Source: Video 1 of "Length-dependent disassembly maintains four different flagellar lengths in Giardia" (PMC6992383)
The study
Giardia lamblia, a parasitic protist, has eight flagella in four pairs of different lengths. Each axoneme runs from a basal body through the cytoplasm, then leaves the cell body at a "flagellar pore" as a membrane-bound flagellum. The authors use live imaging and modelling to study how flagella are built and their lengths maintained.

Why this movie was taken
It is part of the photobleaching (FRAP) experiments on intraflagellar transport (IFT) proteins. Live, attached trophozoites in agarose express IFT81, an IFT-B protein, tagged with mNeonGreen at its native locus. Here the signal is dark on a light background. A 488 nm laser bleached the right posteriolateral flagellar pore ("top left") and right anterior flagellar pore ("bottom right"); these seem to be positions in one field, not separate panels, but this is unsure. Spinning-disc confocal, one frame per second, played at 10x. The printed clock is time after bleaching, 00:00 to 02:59 min. Scale bar 5 µm.

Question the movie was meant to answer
Does the IFT81 signal at the bleached flagellar pores change over time after bleaching, and if so how?

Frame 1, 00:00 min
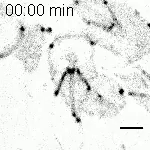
This attached trophozoite uses intraflagellar transport (IFT) to supply eight flagella. In other flagellates, kinesin-2 carries IFT trains, including IFT-B proteins such as IFT81, and their tubulin cargo to the tip, and dynein returns them. Those trains usually load near the basal body, where the flagellum leaves the cell. In Giardia a long, cytoplasmic axoneme separates basal body from exit, so the flagellar pore is a plausible loading site.

IFT81 is concentrated at the central basal-body region, along two diverging cytoplasmic axonemes, probably the posteriolateral pair, and in foci at their ends, which fit the pores. Paired foci at the front margin, joined by a faint arc, fit the anterior pores and axonemes. A weaker midline track ends in two posterior foci, probably the caudal pores. The membrane-bound flagella are barely visible, so most detectable IFT81 lies inside the cell or at its exits.

Bleaching destroys fluorescence, not protein, so recovery at a pore would mean unbleached IFT81 has arrived, whereas a lasting gap would mean a stable pool. Although the clock reads zero, no anterior or posteriolateral pore is clearly emptied; this frame probably precedes the visible bleach, and serves as a baseline with every pore loaded.

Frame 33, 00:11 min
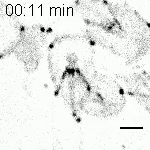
IFT81 has lost its fluorescence along a short middle stretch of one posteriolateral cytoplasmic axoneme, the one with no neighbour beside it. The track is continuous at 00:00 and broken at 00:01, while its partner stays continuous, so this is almost certainly the laser bleach, and the first frame is pre-bleach. The gap is about 1.3 µm wide, midway along an axoneme of about 5 µm, and its centre falls to roughly a tenth of its starting signal. The pore at that axoneme's end and both anterior pores persist. The stated pore targets therefore do not fit; the pattern matches the study's other IFT81 experiment, a bleach of the left posteriolateral cytoplasmic axoneme.

By 00:11 the gap has barely refilled. In Chlamydomonas, IFT trains move at 2–3 µm/s (PMC5662288) and would cross it in under a second. No bright train crosses at one frame per second, so most IFT81 here is probably bound or moving slowly, though sparse or dim trains could be missed.

A small IFT81 focus blinks on outside the flank, clearest at 00:02 and fainter at 00:05 and 00:11. It may be part of a flagellum entering focus.

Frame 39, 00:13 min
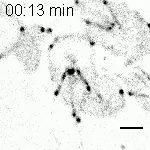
The bleached stretch of the posteriolateral axoneme is still largely empty of fluorescent IFT81. A faint track seems to link basal body and pore at 00:12 and 00:13, but the centre of the gap carries only about a fifth of its starting signal, little above its level at 00:11, and such second-to-second swings are within the flicker of a dim structure. A slow seepage of unbleached IFT81 from the flanking axoneme is possible; rapid refilling is not shown. This keeps slow exchange as the better reading, because fast trains carrying most of the IFT81 would have closed a gap this short at once.

Beyond the opposite pore, an IFT81-rich stretch fades over these two seconds while the pore stays bright. It could lie in this cell's membrane-bound flagellum or be a neighbouring cell's axoneme, and a small focal change would explain the fading in either case. No pore empties, so the pores themselves report nothing about exchange here.

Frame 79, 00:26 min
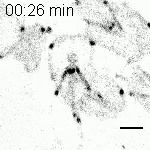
Unbleached IFT81 is slowly returning to the bleached stretch of the posteriolateral axoneme. Averaged over these 13 seconds the centre of the gap holds about 30% of its starting signal, up from about a tenth just after the bleach, and a thin track can be followed from basal body to pore in many frames. Meanwhile the unbleached axoneme next to the gap loses about a tenth of its signal relative to the partner axoneme. A gap that fills while its flanks dim is what diffusion or short-range movement along the axoneme would give, as bleached and unbleached IFT81 mix. No bright front crosses, so processive trains are not needed to explain it, though they are not excluded.

Both posteriolateral pores, both anterior pores and the caudal pores keep their IFT81 in place. The opposite posteriolateral pore looks weaker at 00:26, but only at that moment, which fits noise or focus as well as molecules joining and leaving.

Beyond that pore, the IFT81-rich patch weakens and returns at nearly the same spot, which argues against one train moving away.

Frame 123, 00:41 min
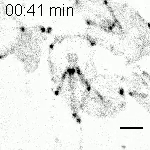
The cell makes little further headway in refilling the bleached axoneme during these 15 seconds. The centre of the gap averages about a quarter of its starting signal, no higher than before, and at 00:36 and again near 00:40 it looks almost empty. Exchange of IFT81 along this stretch is therefore slow, over tens of seconds rather than seconds, with wide frame-to-frame flicker on top. The pore at its end, the partner axoneme, both anterior pores and the caudal pores stay loaded. The opposite posteriolateral pore, weak at 00:26, is compact again at 00:41, so that dip did not persist.

Small IFT81 foci appear just outside the flank at 00:27 and from 00:31 to 00:33, then are gone by 00:36. They lie within about 1 µm of the focus seen in the first seconds, so a piece of external flagellum, perhaps a tip, that moves in and out of focus is likelier than passing trains. Faint traces behind the caudal pores probably mark external flagella, which carry far less detectable IFT81 than the pores.

The patch beyond the opposite pore lengthens into a streak inside the cytoplasmic haze of an adjacent cell, so a neighbour's axoneme is at least as likely as this cell's flagellum.

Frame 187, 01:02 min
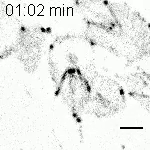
IFT81 creeps back into the bleached axoneme. Over these 21 seconds the centre of the gap averages a little over a third of its starting signal, up from about a quarter. Single frames exaggerate the change: the stretch looks nearly empty at 01:00 and like an almost unbroken track at 01:01 and 01:02, so the dense track at 01:02 is mostly flicker on a slow rise. The gap is still clearly paler than the axoneme on both sides, and the partner axoneme stays loaded. Recovery this slow and incomplete after a minute suggests that much of the IFT81 on the cytoplasmic axoneme is bound for long periods or spreads slowly. In Chlamydomonas, by contrast, the basal-body IFT pool recovers within about 3–10 s (PMC5451262).

The pores and the basal-body pool hold with only flicker, though the basal bodies are near display saturation and would hide modest changes.

A sparse, beaded trace behind the caudal pores comes and goes and is clearest at 01:02, probably IFT81 scattered on a caudal flagellum entering focus. The streak beyond the opposite pore stays separated from it and lies within the adjacent cell's haze, which favours that cell's axoneme.

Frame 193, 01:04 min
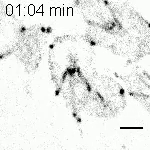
The partly refilled stretch of the bleached posteriolateral axoneme looks almost empty again for one frame: the track is faint but traceable at 01:03, and at 01:04 its middle nearly disappears while the pore at its end stays loaded. A standing axonemal pool is unlikely to detach and clear within a second. More probably this dim stretch slipped partly out of the thin confocal section, because other structures change with it: the basal-body cluster broadens, the midline track toward the caudal pores blurs, and the axoneme-like streak in the adjacent cell sharpens without moving.

The break returns in the same place because this stretch still holds only about a third of its starting fluorescence, so a slight loss of focus drops it below what can be seen. The dense track at 01:02 and the break at 01:04 are thus two extremes of flicker around a slow recovery, neither of them a change in IFT81 supply. The anterior, posteriolateral and caudal pores all keep their IFT81.

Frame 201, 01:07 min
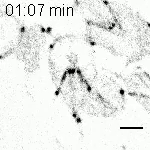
The bleached posteriolateral axoneme is linked to its pore again one second after the break at 01:04. It thins at 01:06 and remains narrow but traceable at 01:07. A new bleach is unlikely, because the stretch returns at once to the level it had before, about a third of its pre-bleach signal, which took a minute to reach the first time. More probably this part of the axoneme is dim because its IFT81 is only partly replaced, so small focal shifts open and close the apparent break. The adjacent cell's axoneme-like streak weakens and spreads out without moving, while the basal-body cluster resolves more cleanly, which fits a small change of focal plane.

A short IFT81-bearing rod beside the adjacent cell stays put through 01:06 and is almost gone by 01:07. Holding still, it is probably a piece of flagellum leaving focus, not a travelling train.

The anterior, posteriolateral and caudal pores all stay loaded with only flicker.

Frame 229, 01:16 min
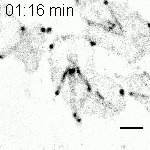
The cell keeps its IFT81 distribution essentially steady over these nine seconds. The bleached posteriolateral axoneme remains traceable from basal body to pore, but its middle is still at a little over a third of the starting signal and clearly paler than its flanks, while the partner stays evenly loaded. Recovery is therefore too slow to register in nine seconds, as expected if most of this IFT81 exchanges over tens of seconds or longer. The anterior and posteriolateral pores hold their foci, and the caudal pores look weaker at 01:11 and 01:16 but strong at 01:14, so that is flicker. A stable pore focus does not mean its molecules are static: IFT81 arriving and leaving at equal rates would look the same, and no pore has been emptied here to expose it.

The adjacent cell's axoneme-like streak strengthens and weakens repeatedly, while its end near this cell's pore stays in place. That again suits a fixed axoneme with changing focus or IFT81 occupancy, not one travelling train.

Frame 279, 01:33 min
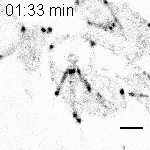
Unbleached IFT81 now fills the bleached gap unevenly. The edge facing the basal body has climbed to about two thirds of its starting signal, while the centre and the pore-facing edge stay at about 40%, so the pale zone narrows toward the pore. This fits a larger supply from the basal-body side, by diffusion from the denser stretch of axoneme there or by slow net movement toward the pore; a slight tilt that takes the pore-side half out of focus could exaggerate it. Total IFT81 fluorescence along this axoneme, measured against its partner, has changed little since just after the bleach, so most of the filling is redistribution along the axoneme with at most a modest supply from elsewhere.

The basal-body cluster, the partner axoneme and the caudal pores persist. The anterior pore on the bleached side is slightly weaker at 01:33 than earlier; a small loss of IFT81, bleaching by the imaging light and a small focal shift are all possible. The neighbours' prominent pore-like foci also stay in place, and none shows an emptying that could mark a pore bleach.

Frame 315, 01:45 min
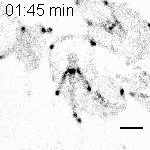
The bleached axoneme continues to regain IFT81: the centre of its gap averages nearly half of its starting signal over these 12 seconds, the most so far, and a thin pale notch on the pore side still marks the bleach. The stretch between gap and pore has meanwhile dimmed to about two thirds of where it began, while the partner has changed little since shortly after the bleach, which again fits bleached molecules mixing outward as unbleached ones move in. Both anterior pores carry strong foci at 01:45, but they rise and dip in between, so this is flicker. The caudal foci persist.

A nearly IFT81-free zone between the anterior arc and the basal bodies, with a faint round haze in its middle, also persists. It is probably the ventral disc, whose microtubule sheet would exclude most cytoplasm from this thin section, with the haze marking the disc's bare area. Its steady outline fits a cell that stays attached, so the slow filling of the axoneme is not caused by the cell moving.

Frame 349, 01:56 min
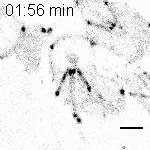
The bleached posteriolateral axoneme stays joined to its pore, with the centre of the gap still at a little under half its starting signal, so recovery has made no clear gain in these 11 seconds. The narrowed pale notch remains on the pore side. Having risen slowly for over a minute and a half, the gap may be nearing its limit, set by the bleached IFT81 that stays bound or remains mixed into this axoneme.

The anterior pore on the opposite side fluctuates: its focus is strong at 01:45, patchier through the following seconds, brighter again near 01:55 and a diffuse, weak patch at 01:56. Since its brightness does not fall steadily, this is not a measured loss of IFT81. The other anterior pore stays compact, so a local tilt or changing occupancy fits better than dimming of the whole cell.

The neighbour in front shows a track joining its basal bodies to a pore-like focus whose strength varies within its usual flicker.

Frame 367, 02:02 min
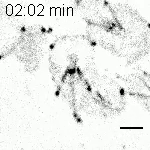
The anterior pore on the opposite side has its compact focus back: it is diffuse at 01:56, compact by 01:58 and, after some flicker, still compact at 02:02. A brief local tilt or normal fluctuation of a standing pool is therefore likelier than IFT81 leaving, and this is not bleach recovery.

The bleached posteriolateral axoneme thins again in its middle, to about a third of its starting signal averaged over these seconds, while its pore stays loaded. As at 01:04, the frame at 02:02 comes with a broader basal-body cluster and a sharper axoneme-like streak in the adjacent cell, which favours a small focal shift over IFT81 leaving. The partly refilled stretch is the dimmest part of the axoneme, so it shows such shifts first. The streak strengthens in place without advancing, as a fixed axoneme would.

The neighbour in front loses its compact pore-like focus while its basal-body cluster spreads, so focus is the likelier cause there too. The other pores keep their IFT81.

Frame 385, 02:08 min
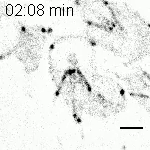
The bleached axoneme is traceable again through its middle, with the centre of the gap close to 40% of its starting signal and still paler than both flanks at 02:08. Over the same seconds, the adjacent cell's axoneme-like streak weakens in place, and the neighbour in front regains the compact pore-like focus it had lost. These coordinated reversals support a small focal shift as the cause of the thinning at 02:02, laid over a gap that has recovered only in part.

The anterior pore on the opposite side softens again after about 02:02 and is weaker and less compact at 02:08, while its partner stays compact. Having already dimmed and returned, it is more likely fluctuating, through local tilt or changing IFT81 occupancy, than steadily losing protein. The posteriolateral and caudal pores keep their foci. A sparse trace behind the caudal pores reappears, probably IFT81 on a caudal flagellum entering focus.

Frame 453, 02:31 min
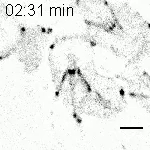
The cell holds the bleached axoneme at about 40% of its starting signal in the middle of the gap for these 23 seconds, with no further gain. About two minutes after the bleach, the mobile IFT81 appears largely mixed in, and what is missing probably reflects slowly exchanging molecules and bleached ones still on the axoneme. The partner axoneme, basal bodies and caudal pores stay loaded.

The anterior pore on the opposite side is strong at 02:16, then drops sharply at about 02:23 to 02:25 and settles about a tenth lower, a small, patchy cluster by 02:31, while its partner stays compact. The pore of the bleached axoneme and the opposite posteriolateral pore dim slightly at the same time. A shared dip at the cell's edge fits a small tilt better than IFT81 leaving one pore, since the basal bodies stay sharp. In a neighbour, one of two paired pore-like foci has been fading gradually relative to the other, by about a fifth since the start, through focus or loss of IFT81.

The small focus outside the flank returns at about 02:26 to 02:30. The adjacent cell's streak lengthens and fades in place.

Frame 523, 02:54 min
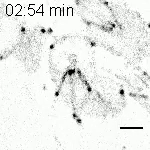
The bleached axoneme stays at its plateau, about 40% of its starting signal in the middle of the gap, and remains linked to its pore by a thin track. The anterior pore on the opposite side does not truly regain its earlier strength: its focus tightens in some frames, including 02:51 and 02:54, but its brightness stays about a tenth below its level before 02:23. The opposite posteriolateral pore stands out slightly better from its axoneme from about 02:42, a change near flicker. Local tilt or a small loss of IFT81 at the anterior pore both remain possible.

The IFT81-bearing focus just outside the flank is strong at 02:33 to 02:34 and is seen in most frames from 02:39 to 02:54, shifting by only about 1 µm. IFT trains in Chlamydomonas would travel tens of micrometres in that time (PMC5662288), so this is not a travelling train. It sits where a focus blinked in the first seconds and near those at 00:27 to 00:33, so it is probably a nearly fixed piece of flagellum, perhaps a tip where IFT81 gathers, moving in and out of focus; a stalled cluster or debris is possible.

No pore has shown an emptying, so turnover there remains unmeasured.

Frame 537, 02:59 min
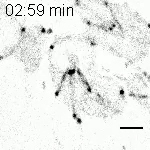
The cell ends the three minutes with the bleached axoneme still marked by a pale stretch, at about 40% of its starting signal in the middle of the gap, while its partner, the basal bodies and most pores remain loaded. IFT81 on this cytoplasmic axoneme therefore exchanges partly and slowly.

The anterior pore on the opposite side falls further and stays low for the last five seconds, about 30% below its opening level and the lowest sustained value of the movie, while its partner stays compact. Local tilt or loss of IFT81 could do this, and the movie ends before it resolves. In a neighbour, one of two paired pore-like foci is also at its weakest, more than a third below its opening level, after a gradual decline that its companion does not match.

The small IFT81 focus outside the flank persists faintly within about 1 µm of its earlier place, supporting a nearly stationary piece of flagellum over a fast train.

A stable distribution is compatible with constant IFT81 exchange at the pores. Because no pore here was emptied, these frames measure recovery on the axoneme, not at the pores.

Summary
This attached trophozoite kept IFT81 at the basal bodies, along both posteriolateral cytoplasmic axonemes and at the anterior, posteriolateral and caudal pores for three minutes; external flagella carried only sparse, intermittent signal. Between 00:00 and 00:01 the laser bleached a stretch about 1.3 µm wide in the middle of one posteriolateral cytoplasmic axoneme, leaving about a tenth of its signal at the centre. No pore was bleached in this field.

The gap refilled slowly and only in part. Its centre averaged about 30% of the starting signal at 00:14–00:26, a little over a third at 00:42–01:02, nearly half at 01:34–01:45 and about 40% from 02:09 to the end. The side facing the basal body filled most, and a narrow pale zone on the pore side persisted to 02:59. Apparent refilling or breaking within a second (00:12, 01:01–01:02, 01:04, 02:02) was flicker, at 01:04 and 02:02 with a small focal shift. One anterior pore fluctuated, weakened after 02:23 and was lowest at 02:55–02:59, through tilt or loss of IFT81.

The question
This movie does not test recovery at flagellar pores. It shows one bleach, on a posteriolateral cytoplasmic axoneme, which is what the legend of the companion IFT81 movie describes. The companion clip instead shows two pores emptied at once, in cells at the top left and bottom right of its field, so the two clips appear to be exchanged. In that clip the posteriolateral pore regained about a third and the anterior pore about half of its signal in two minutes, without correction for imaging loss and from one pore of each kind. Pore IFT81 therefore does exchange, gradually and incompletely over that time.

For the axoneme, unbleached IFT81 does return, over tens of seconds, reaching about half. Fast trains carrying most of the IFT81 would have closed the gap in seconds, since trains in Chlamydomonas move at 2–3 µm/s (PMC5662288). Slow diffusion or binding and release along the axoneme fits better. Sparse trains would be missed at one frame per second.

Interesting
1. As the gap filled, the axoneme beside it dimmed relative to the partner, and total signal along the bleached axoneme stayed nearly constant (00:01–02:00). IFT81 may move mainly along the cytoplasmic axoneme, with little exchange with the cytoplasm over this time. Confidence is moderate: it is one cell, and tilt could dim the pore side. Repeating the bleach in many cells, with the axoneme marked in a second colour, would test it.

2. The gap filled more from the basal-body side than from the pore side (01:17–01:45). This could be net movement toward the pore, or diffusion from the denser side. Confidence is low. Bleaching the same axoneme near its base and near its pore, at faster frame rates, would separate the two.

3. A focus outside the flank blinks at nearly one place (00:02, 00:27–00:33, 02:26–02:59). It may be a flagellar tip that gathers IFT81, as trains do at tips in Chlamydomonas (PMC5662288), or a stalled cluster or debris. Confidence is low. A membrane or axoneme label would distinguish them.

